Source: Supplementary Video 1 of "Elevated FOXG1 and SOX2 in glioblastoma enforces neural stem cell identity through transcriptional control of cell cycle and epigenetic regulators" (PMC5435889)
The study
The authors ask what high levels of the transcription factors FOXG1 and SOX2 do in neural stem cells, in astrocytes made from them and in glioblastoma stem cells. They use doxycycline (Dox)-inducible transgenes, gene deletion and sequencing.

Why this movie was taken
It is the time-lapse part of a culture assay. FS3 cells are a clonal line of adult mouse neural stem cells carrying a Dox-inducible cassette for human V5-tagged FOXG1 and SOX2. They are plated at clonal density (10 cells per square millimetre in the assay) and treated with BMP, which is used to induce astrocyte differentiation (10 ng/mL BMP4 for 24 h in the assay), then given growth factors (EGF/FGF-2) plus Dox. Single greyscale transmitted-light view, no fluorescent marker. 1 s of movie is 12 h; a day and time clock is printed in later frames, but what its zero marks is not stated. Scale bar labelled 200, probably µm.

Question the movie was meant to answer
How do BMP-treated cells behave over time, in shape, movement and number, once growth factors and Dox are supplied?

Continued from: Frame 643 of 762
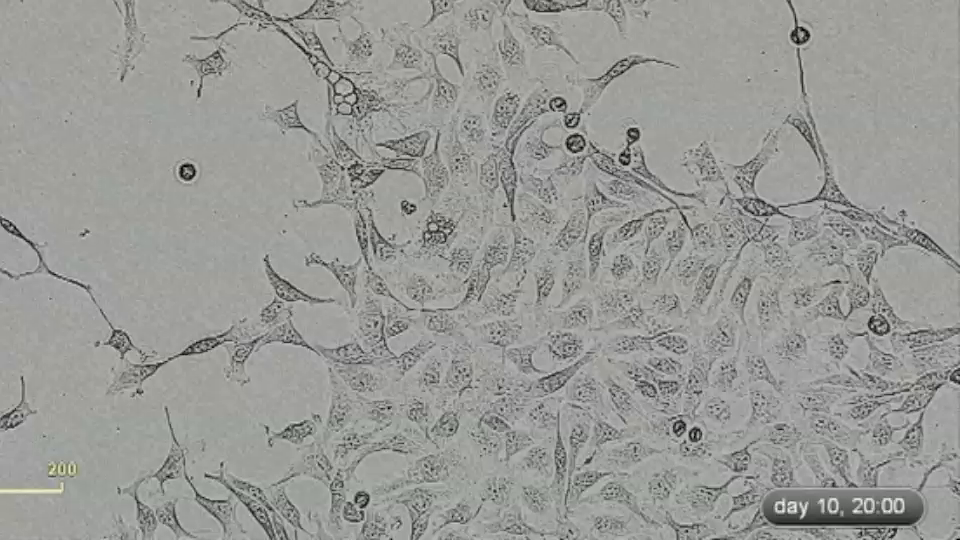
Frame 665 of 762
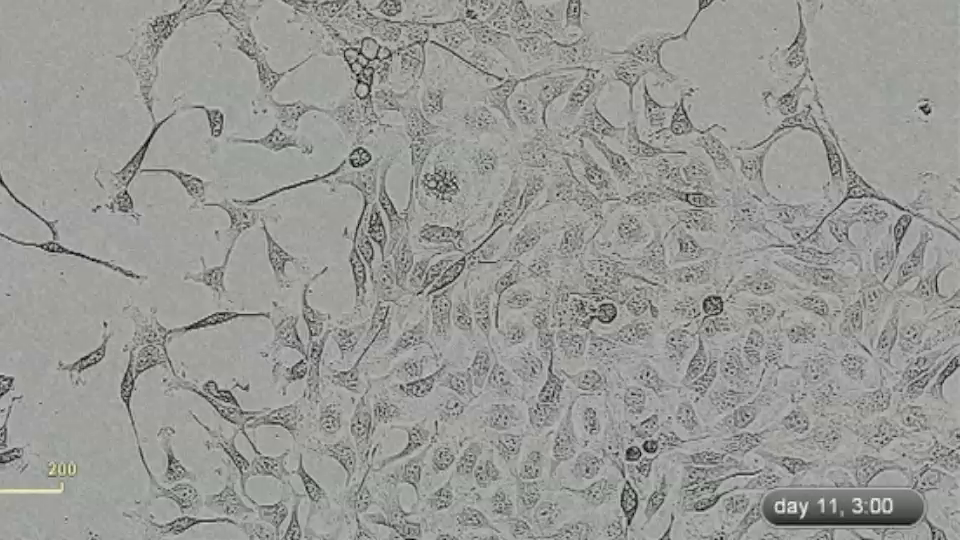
The wave of division peaks and breaks while the colony keeps invading open space. Six or more sites hold rounded cells or pairs at 23:00, including several small spheres at the right-hand edge, yet by 0:00 almost all have respread. With mitosis this brief, loosely aligned cycles could explain the lull. Cycling has not stopped, for at 1:00 a cell near the lower-left margin has a dark plate at each end, as sister chromosomes part, and fresh spheres appear in the core by 2:00 and 3:00.

The lone sphere at left confirms my mitosis reading: by 21:00 it is two joined cells, which then separate into armed migrants. Such divisions, plus cells leaving the sheet, probably populate the left side, now a loose network.

Some cells fare badly. Scattered dark fragments in the lower colony at 21:00 suggest apoptosis or severe blebbing. A round cell beneath the vacuolated one stays rounded from 22:00 and looks granular, five hours being too long for these mitoses; it is probably arrested or dying. Both vesicle-filled cells remain undivided.

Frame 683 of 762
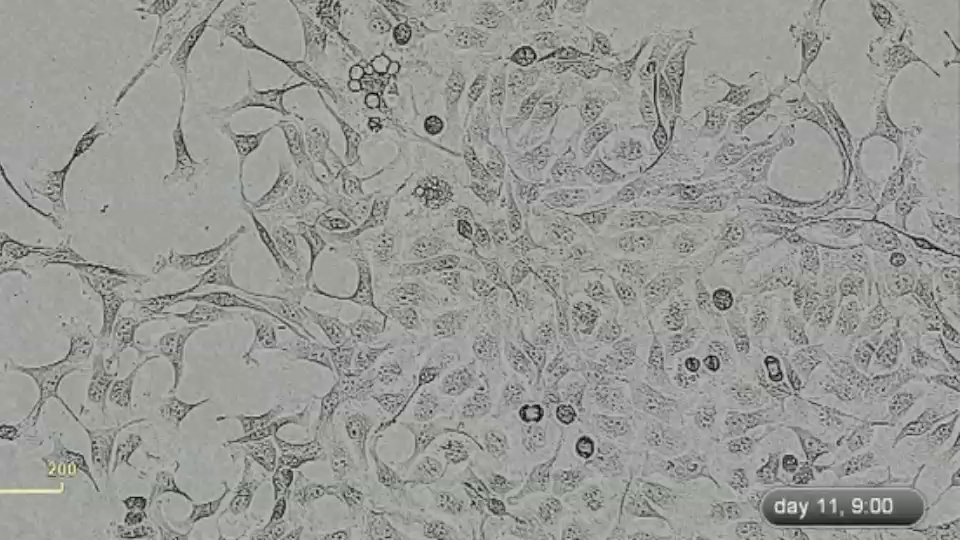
The colony is entering another burst of division, with chromosome separation visible in two cells at once. Only a few cells are rounded at 7:00, but by 9:00 about ten sites hold spheres or pairs. In the lower core one cell carries two parallel dark bars, and nearby an elongated cell has a bar near each end, as expected when anaphase pulls sister chromosomes apart. A separated daughter pair lies between them. This burst follows the last by roughly ten hours, probably too soon for the same cells to be dividing again, so a different cohort is likelier.

At left, isolated spheres at 4:00, 6:00 and 8:00 are each replaced by spread cells within an hour. Their neighbours join and align into a cable between shifting open gaps, and long cells also bundle around the upper colony, probably by pulling on one another.

The round cell beneath the vesicle-filled one shrinks after 5:00 to a small ragged remnant, strengthening my reading that it was dying. Both vesicle-filled cells remain undivided.

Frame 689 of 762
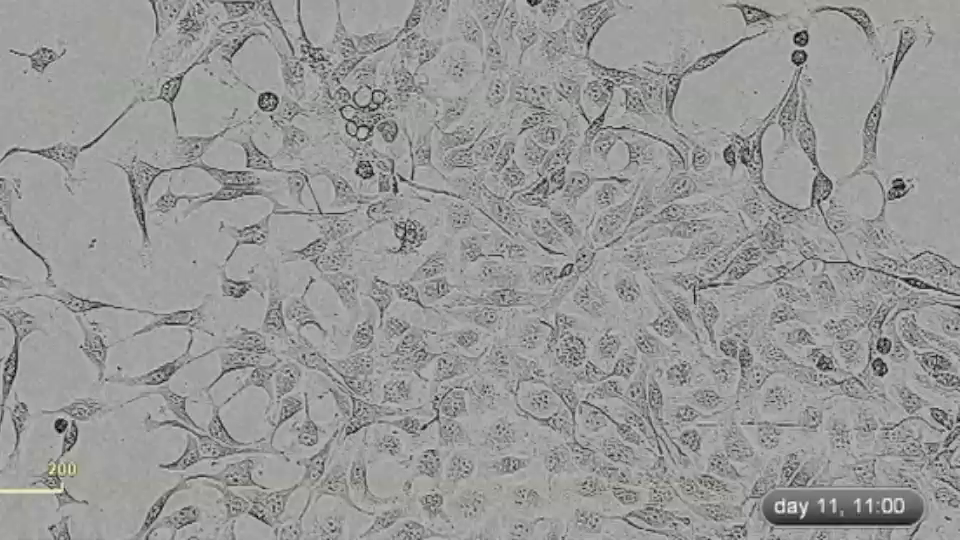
The burst of division is passing into a quieter, scattered phase while cell traction remodels the colony's edges. The lower-core cells caught in anaphase at 9:00 are no longer rounded by 10:00, and spread cells fill their sites, so chromosome separation, cleavage and respreading probably fit within an hour. Division moves elsewhere: a tight pair sits among the left-hand cells at 10:00, with single spheres in the sheet, and by 11:00 there are pairs at the right edge and at the tip of an upper-right strand.

The left-hand cable proves short-lived. It loosens by 10:00, and by 11:00 its area holds separate spindles linked by thin processes. At upper right, the ring around the round gap opens into wider spaces bounded by stretched cells, probably as migration pulls against weak contacts.

Both vesicle-filled cells persist undivided. The lower one becomes darker and more compact with clearer vesicles, which supports vacuolation and perhaps stress, though its fate is open.

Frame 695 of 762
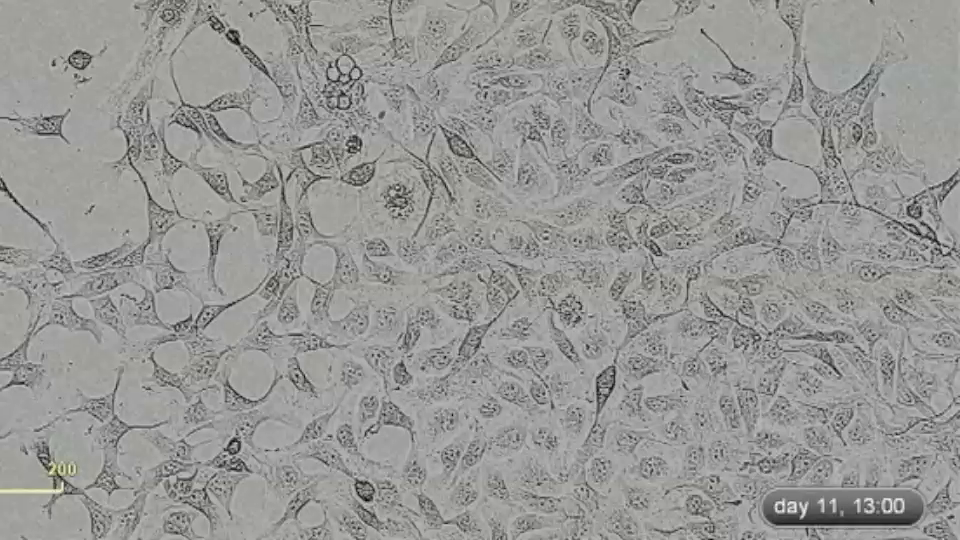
Division continues in quick turnover while the left-hand cells knit into a network. The 11:00 pairs are no longer rounded by 12:00, when new pairs occupy the core, the upper right and the margin of the left-hand gaps, and several small spheres line up on the right-hand chain. By 13:00 the three pairs have given way to spread cells, and the upper-left sphere to two dark bodies along a strand, probably its daughters.

On the left, cells join around smooth, rounded gaps. Such inward-curved edges fit actomyosin tension between anchored contacts, with migration and new daughters probably bridging the former open space.

The lower vesicle-filled cell's compaction was temporary: its granular centre now sits in a broad, thin skirt, so it re-adheres rather than steadily declining. It and the upper one, with large clear vesicles, remain undivided. A dense ragged body beneath the upper cell persists through all three hours, probably the dying remnant noted earlier.

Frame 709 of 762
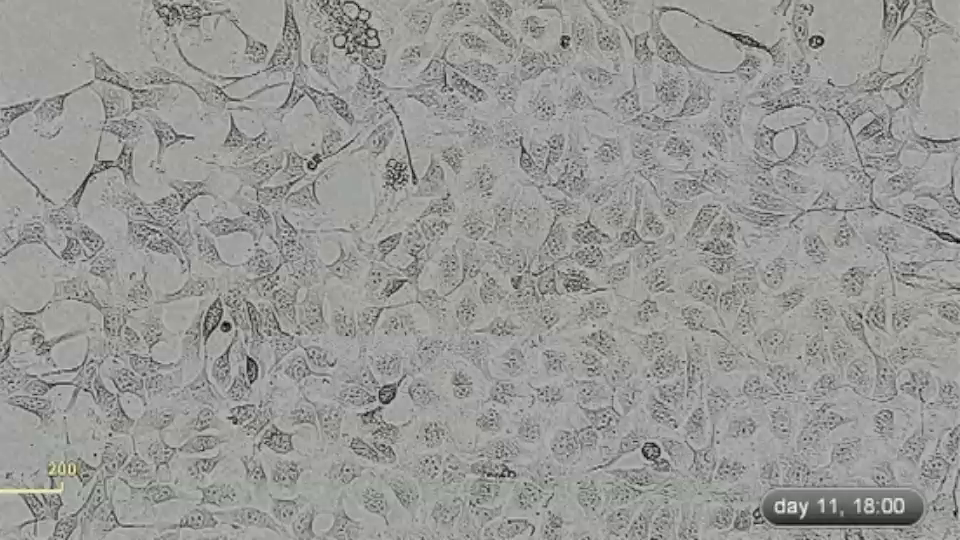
The colony is turning an open network into a near-continuous sheet, with division and spreading both closing the spaces. A short burst puts about nine sites in mitosis at 14:00, counting spheres and pairs, some with bars or figures that fit condensed chromosomes. Most have respread by 15:00, and only a few cells round at each hour after that. Coming five hours after the 9:00 burst, this weakens my idea of ten-hourly cohorts; mostly asynchronous cycling fits better.

On the left, the cells keep reshaping their gaps until, by 18:00, spread cells cover most of the lower area. Two dark, tethered bodies there at 17:00 probably become the two spindles seen next, as daughters would. Core cells pack more evenly, but the bar-bearing sphere at 18:00 shows crowding has not stopped division.

A small dense body with scattered fragments at 16:00 suggests apoptosis. Both vesicle-filled cells remain undivided; the lower loses its broad skirt and now shows clustered small vesicles, so its re-adhesion was also temporary.

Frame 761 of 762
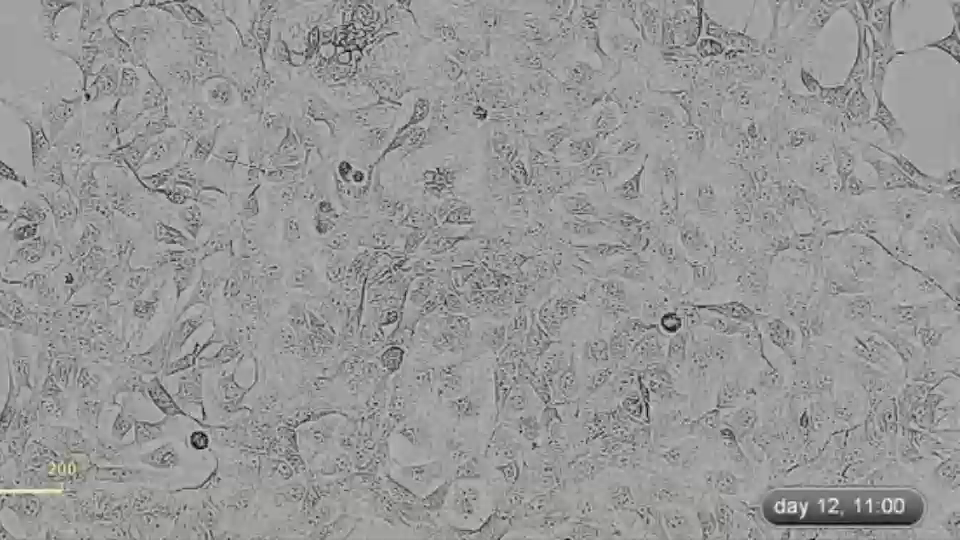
The colony has become an almost continuous sheet that still divides, so near-confluence has not stopped the cycle. Over 17 h, the left-hand cells first rearrange their rounded gaps. By 2:00 they lie as crowded, aligned spindles, and by 11:00 they form broad, thin, touching cells, leaving open space mainly at the upper corners. Daughters and migrants probably both fill the gaps, with flatter cells sharing adhesion across the surface.

Mitosis fluctuates without steadily declining: about ten sites hold spheres or pairs at 2:00, fewer at 6:00, many again at 8:00 and a handful at 11:00, including a bar-bearing sphere inside the sheet. This supports mostly asynchronous cycling.

Both vesicle-filled cells remain undivided, and a small dense body lingering among the left-hand cells is probably an apoptotic remnant.

A few scattered cells have thus given rise to a large, motile population after BMP, consistent with progenitor-like expansion under EGF/FGF-2 and FOXG1/SOX2. Without a no-Dox control or markers, this movie cannot prove prior astrocyte identity, full arrest or the transgenes' share.

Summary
EGF and FGF-2 keep neural stem cells cycling and motile. BMP opposes this through SMAD signalling, and Dox-induced FOXG1 and SOX2 probably push back toward the progenitor programme. At the start, sparse cells are branched, flat or spindle-shaped. Counting back from the printed clock, this is about day 1, 22:00. Some settled cells then re-elongate and migrate, and about 51 h in (day 4, 1:00) one of them, flat at the start, very probably rounds up and divides into two (frame 155). Its two daughters become four 14 to 17 h later and about eight by day 5, 12:00. The colony holds about twenty cells by day 7 and the mid-twenties at day 8, 14:00, as cells also leave it. It then reaches roughly 45 by day 9, 6:00 and 100 by day 10, 5:00, although migrants inflate the count. Cells round up, divide and respread within about an hour, largely asynchronously, while daughters migrate outward in chains. Separating chromosomes can be seen from day 7 onward. By day 12, 11:00 the cells form a nearly continuous, flatter sheet that still contains mitoses. A few cells never visibly divide, and some probably die.

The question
The movie answers it partly. After the stated BMP treatment some cells change from settled, flat or compact shapes to motile spindles (frames 97–193), and one such cell very probably resumes division (155) and seeds most of the early colony (197–263). The movie's legend gives re-entry at 48 h and a cycle near 24 h; the first rounds here look quicker, about 15 to 19 h, and growth of the visible group is slower later because cells disperse. Near-confluence does not stop division (761). The response is uneven: the branched and compact cells stay single for long periods. The movie does not show that founders were arrested astrocytes, when Dox began, or whether growth factors alone would suffice. In a related Dox-FOXG1 line, fewer than 5% of BMP-treated cells took up EdU in EGF/FGF-2 alone (PMC7618753), but FS3 cells need their own no-Dox control and identity markers to decide whether this is dedifferentiation.

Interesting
One main founder. A single re-entering cell gives about eight descendants within 35 h while neighbours stay single. The flat-to-spindle change resembles that described when quiescent neural stem cells resume cycling (PMC7618753). Founders may differ in transgene level or depth of BMP response, though migration complicates lineage later. Moderately sure. Test by lineage tracking with V5 staining, GFAP and cell-cycle reporters.

Vesicle-filled cells. Two cells with large or clustered clear vesicles (clear in 683) persist for many hours undivided while neighbours cycle. They may be senescent, stressed, or full of macropinosomes: FOXG1 induces FOXO6, and forced FOXO6 gives neural stem cells large acidic vacuoles by macropinocytosis, with highly vacuolated cells EdU-negative yet viable (PMC11625887). Sure of the vesicles and lack of visible division, unsure of cause. Test with dextran uptake, FOXO6 and LAMP1 staining, senescence markers and a no-Dox comparison.

Late flattening with continued mitosis. Between 683 and 761 cells become broad and thin as space closes, yet spheres with chromosome bars remain. Crowding could change adhesion or start differentiation in a subset while others cycle. Flattening is clear; its meaning is a guess. Test with EdU, GFAP, Nestin and YAP staining across densities, and with Dox withdrawal.

